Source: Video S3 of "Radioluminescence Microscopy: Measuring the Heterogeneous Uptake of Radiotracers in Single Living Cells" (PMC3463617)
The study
The authors grow live cells sparsely on a thin CdWO4 scintillator plate, which gives off light when a radiotracer decays nearby, and image that light with a sensitive microscope. They test whether the method can measure radiotracer in individual cells over time.

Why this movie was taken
It is one of three time-lapse experiments with FDG, a radioactive (18F) glucose analogue. MDA-MB-231 human breast cancer cells were incubated with FDG (400 µCi, 1 h) and washed to remove it from the medium; imaging began about 15 min later. Left: radioluminescence, reporting radioactivity, in false colour (apparently blue low, red high; no colour bar). Right: brightfield of the cells. The paper says radioluminescence images were corrected for radioactive decay. Images were taken every 6 min; the text says for 8 h, but the printed clock runs from 0h to 10h. The scale bar is unlabelled; it is 100 µm in the matching figure, probably the same here.

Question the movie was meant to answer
What happens over time to the radioluminescence signal of individual cells once FDG is removed from the medium, and does it differ between cells?

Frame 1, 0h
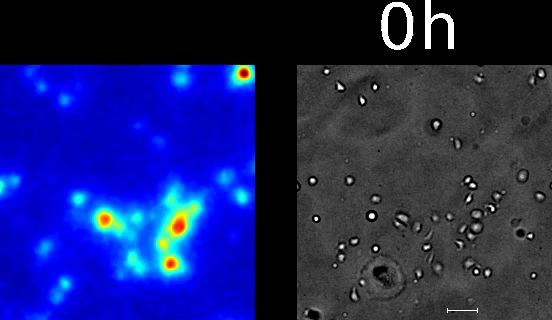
These MDA-MB-231 breast cancer cells take up FDG through glucose transporters, mainly GLUT1 in this type of cell. Hexokinase then phosphorylates it to FDG-6-phosphate, which can neither cross the membrane nor proceed normally through glycolysis, so label accumulates. Trapping is not absolute: phosphatase activity can regenerate free FDG, which transporters carry in both directions. With tracer gone from the medium and physical decay corrected, a falling signal would point mainly to net loss from a cell, and a stable one to retention. The signal reports 18F, however, and cannot distinguish FDG from its phosphate.

The cells now hold the tracer left after loading, washing and the roughly 15 min before imaging, and they hold it very unequally. Several strong foci coincide with cells in the loose central group and one near the field's edge, while many isolated cells give weak signals and some compact, refractile ones show almost none. Differences in transport, hexokinase activity, size or viability could probably explain this, and some early efflux may already have occurred. Most cells are rounded or only slightly spread. Where neighbours crowd together their glows merge, because the radioluminescence blur is wider than a cell, so the strongest central focus may combine several cells.

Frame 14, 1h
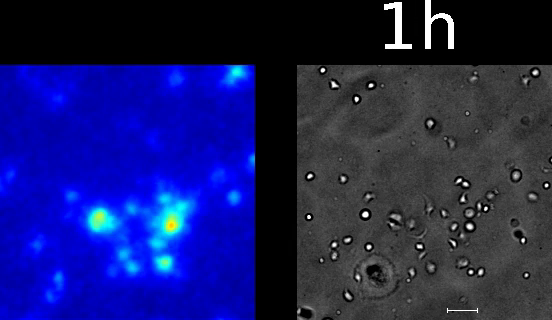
The cells are losing tracer, and at different rates. With no FDG outside, the gradient favours export through glucose transporters. Most of what leaves now has probably first been released from FDG-6-phosphate by phosphatase activity: in MCF-7 breast cancer cells about 10% of the label left within 5 minutes of fresh medium, attributed to free FDG, and appreciable release continued afterwards (PMC3065808). Signal falls throughout the field, steadily rather than in a sudden drop, which fits efflux better than abrupt lysis.

The cell at the field's edge started among the strongest and fades fastest, keeping about 40% of its starting signal, although it is still there and still refractile, so detachment is not the cause. The lowest strong focus of the central group keeps a little over half, while the left focus and the largest central focus each keep about 70%. Physical decay would lower every cell by the same fraction, so it cannot explain this spread. Cells probably differ in phosphorylation, dephosphorylation or transport, though crowded neighbours share overlapping signal. Most cells hold their places and remain rounded; between the main foci one cell thins into a crescent and another begins to send out a process.

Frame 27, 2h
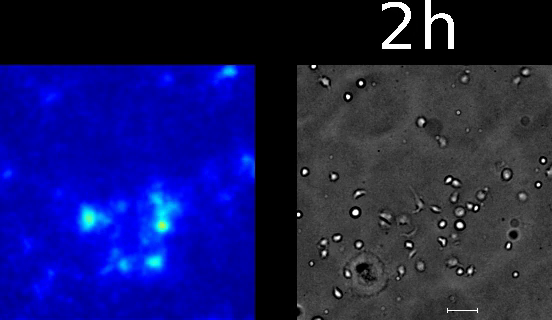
The cells keep losing tracer, but more slowly than before, and they now separate further. The largest central focus, which had kept the same fraction as the left focus, loses about a quarter of its remaining signal and falls to nearly the left focus's level, while the left focus loses about a sixth; their order now lies within frame-to-frame noise. The lowest strong focus, which faded early, declines only modestly, and the edge cell's rapid loss also slows. Cells thus seem to differ in the timing of loss as well as its extent, probably through different balances of FDG-6-phosphate, dephosphorylation and export. Several weakly labelled isolated cells approach background.

The largest focus sits over a rounded, refractile cell beside close neighbours, yet a similarly refractile cell just outside the left focus gives almost no signal, so rounding alone does not predict tracer content. Between the two main foci one cell draws out a long, thin process and the crescent-shaped cell stays thin, showing that some cells are still remodelling their shape. The common displacement of all cells is stage drift, not migration.

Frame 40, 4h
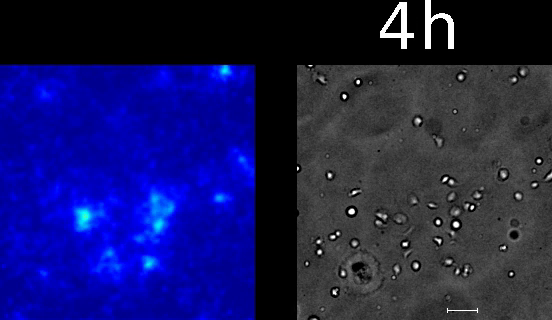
The cells go on losing tracer, and some hold it better than others. The largest central focus stays high for about the first half of this interval, then drops below the left focus, so that it now keeps little more than a third of its starting signal while the left focus keeps about half. Its refractile cell remains in place, so gradual export fits better than detachment or lysis. The left focus, over a close pair of cells, declines only modestly, as does the lowest strong focus, while the weaker focus beside the latter breaks into faint patches.

Free FDG has probably long gone, so continued loss should depend on how fast FDG-6-phosphate is dephosphorylated. Cells with high hexokinase relative to phosphatase activity would retain more, because hexokinase can trap freed FDG again before it leaves. The signal cannot test this directly.

The elongated cell between the main foci withdraws its long process, and a few flatter cells become rounder and more refractile. Loosening adhesion, stress or entry into mitosis could cause this; no division is visible.

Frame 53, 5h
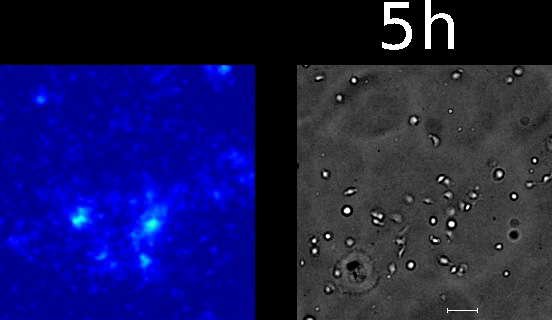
The cells now lose tracer slowly, and the strongest ones are close to a plateau. The left focus, over its close pair of cells, shows little net change and stays on average slightly above the central group, although single frames bring them level. In the central group, signal over the upper cells fades a little while the part over the rounded, refractile cell persists. The lowest strong focus holds for roughly the first half of the interval, then dips with its cell still in place. That dip is too brief to tell export from noise.

Slow loss is what a remaining pool of mostly FDG-6-phosphate would probably give, with dephosphorylation limiting escape. By now, however, about 85% of the 18F has decayed, and correction amplifies counting noise, so brief brightenings are not evidence of re-uptake. Much of the background also sits at the lowest displayed value, so weak cells can seem empty while still holding some tracer.

Between the main foci, a rounded cell appears to elongate, so some cells still remodel their shape and rounding is not a one-way decline.

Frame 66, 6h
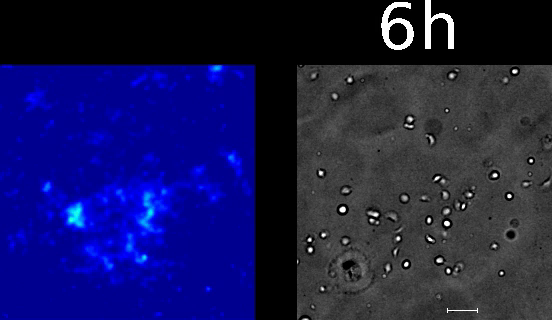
The cells still holding most tracer now keep nearly all of it, as expected if slow dephosphorylation of FDG-6-phosphate limits further loss. The close pair of cells under the left focus shows no clear net loss, still keeping a little under half of its starting signal. Signal over the central group flickers and ends more patchily along its cells, without the peak over the rounded, refractile cell, which is still in place. That cell may have lost a little more tracer, but about 90% of the 18F has now decayed, and counting noise breaks up the pattern. The lowest strong focus rises again for much of the interval before shrinking, which with no FDG outside is probably noise.

From about 6.2h, a small refractile body appears against an isolated, almost unlabelled cell above the group and enlarges over the next half hour, briefly lobed. A bud that starts small and grows suggests a bleb or a cell fragment being pushed out. A daughter cell sliding out from above or below the other is also possible, but no elongation or symmetrical furrow precedes it. Between the main foci, an elongated cell rounds up.

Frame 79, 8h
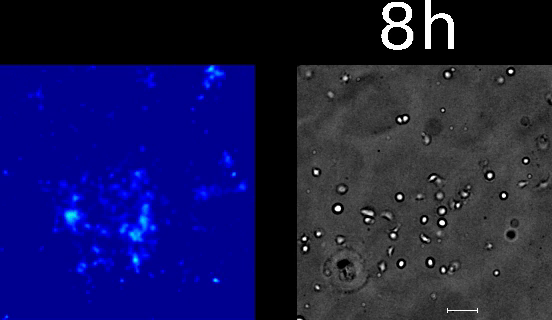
The most strongly labelled cells, the close pair at the left focus, still retain tracer with no resolvable net loss, consistent with a slowly released, probably mostly FDG-6-phosphate pool. The central group seems to weaken slightly, within the noise. The left focus first dips, then flares briefly and returns to its earlier range; with no FDG supplied outside and about 95% of the 18F decayed, amplified counting noise explains this better than re-uptake.

The cell at the lowest strong focus rounds up, becomes brightly refractile and shifts by about 25 µm, probably because its adhesion loosens. Its signal seems to decline meanwhile, but so do the upper central cells, and most of the field is now clipped to the lowest displayed value, so faint tracer drops out of view and the loss cannot be tied to rounding.

The bud on the isolated cell above the group reaches the size of its partner early in the interval, while the original body shrinks, so one cell has apparently split its contents between two touching bodies that then turn about each other. Delayed separation after division or a large persistent bleb would both fit, and their tracer is too weak to show how it was shared.

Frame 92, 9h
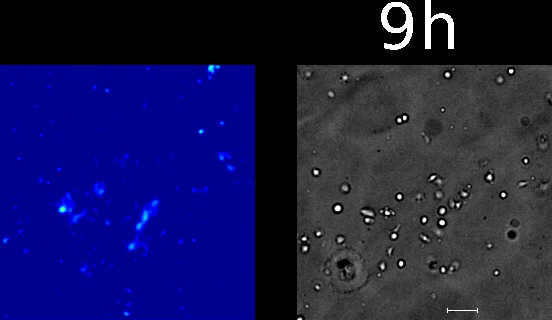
The most strongly labelled cells still hold tracer, but some neighbours now change abruptly in ways that suggest damage. Midway through the interval, at about 8.7h, the rounded cell at the lowest strong focus breaks into lobes and within about 6 min becomes a dark, poorly refractile remnant that does not recover. Its weak remaining signal falls to background at about the same time, just before the lobes appear, and stays there. A leaky membrane would release FDG-6-phosphate without dephosphorylation or transporters, so lysis is the likely reading of the cell's collapse and a plausible cause of the signal loss. However, weak intact neighbours also drop to background around this time, because about 97% of the 18F has decayed and most of the field is clipped to the lowest displayed value, so the match is not proof.

The crescent-shaped cell beside the left pair breaks up into a cluster of small refractile lobes, resembling apoptotic blebbing, though no death marker confirms it.

The left focus flares again, then ends smaller, without evidence of re-uptake. The central group persists patchily. The two bodies above it stay paired and of similar size.

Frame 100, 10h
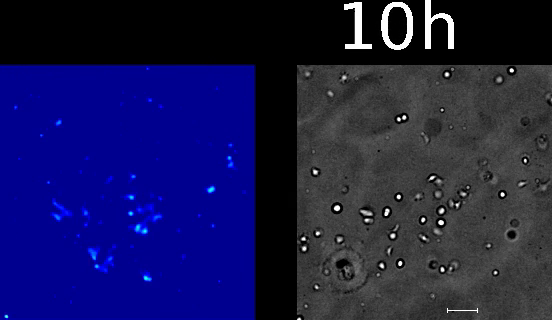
The left pair of cells and the central cells still hold residual tracer, with no resolvable further loss. Signal recurs over both sites for most of the interval, and the final dimming at the left pair is too brief to call efflux. With about 98% of the 18F decayed, the patches that appear near weakly labelled cells below them are probably counting noise.

Cell damage may be spreading. At the start of the interval, a compact refractile cell to the right of the central group collapses within about 6 min into a dim, granular remnant in place, as sudden membrane rupture would. It had no detectable tracer left, so release cannot be tested. Another cell, above and left of the left pair, shrinks and fades in brightfield more gradually.

The lobed cell beside that pair draws back into a smooth, compact, slightly elongated body. This weakens the apoptotic reading at 9h, because reversible blebbing also fits.

Overall, these cells lost tracer quickly at first, then slowly and unequally. The fast part lasted too long to be mainly free FDG if release is as quick as in MCF-7 cells, where free FDG left within minutes (PMC3065808). Dephosphorylation that slows, or label moving into better-retained forms, would fit as well.

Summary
MDA-MB-231 cells probably take up FDG through glucose transporters and trap it as FDG-6-phosphate. Once outside FDG is removed, free FDG can leave the way it came, while the phosphate must first lose its phosphate group. At 0h the cells hold very unequal amounts: a few strong foci stand out while many cells are weak or nearly unlabelled. Signal falls steeply in the first 1.5 h, most at the cell near the field's edge, then more slowly to about 5h. The left pair then shows no resolvable further loss to 8h, while the central cells seem to weaken slightly. In MCF-7 cells free FDG leaves within minutes of washing (PMC3065808), so even the early loss here may be largely dephosphorylated tracer; the movie cannot identify either pool. By 10h about 98% of the 18F has decayed and only noisy patches remain. Most cells stay rounded and in place. One cell splits into two touching bodies from 6.2h, and two cells collapse abruptly, at about 8.7h and 9.4h.

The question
Partly answered. Individual cells lose signal after FDG is removed, quickly at first and then more slowly. The display suggests that by about 5h the left pair still keeps nearly half of its starting signal, the central and lowest strong foci about a third, and the edge cell about a fifth. Uniform physical decay cannot produce such different fractions, and uncorrected decay alone would leave only about 14%, so the images behave as decay-corrected and net efflux is the likely cause. Cells clearly differ in starting signal and, over the first 4 to 5 hours, in loss. Later differences are less reliable: counting noise dominates, and a growing part of the field is clipped to the lowest displayed value, so weak cells vanish whether or not they are empty. Crowded cells share overlapping signal, and without a colour bar these fractions are approximate.

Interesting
1. A brightly refractile cell just left of the left pair stays rounded from 0h to 10h with almost no tracer, although other refractile cells are strongly labelled. It may be dead or metabolically quiet. The low signal is fairly certain, the cause is not. A viability dye, with GLUT1 and hexokinase staining, would test this.

2. The two bodies above the central group begin at 6.2h as a small bud on one cell. The bud grows to equal size in about 40 min as the first body shrinks, and both are still rounded and touching at 10h. No symmetrical furrow is seen, so a large persistent bleb is as likely as division into daughters that fail to respread. A histone reporter and a membrane dye would separate these.

3. Late in the movie, two cells collapse within about 6 min each, and one lobed cell becomes smooth again. The first collapse, at the lowest strong focus, coincides with the loss of its last signal, as release through a broken membrane would, but fading intact neighbours make this uncertain. Radiation, scintillator contact or imaging stress could cause damage, while the recovery suggests reversible blebbing. Cells here are rounder from the start than in the paper's other two movies, where less FDG was used, and some cells there also round up or turn granular, so dose alone may not explain it. FDG-free and dose-varied controls with propidium iodide and annexin V would help.

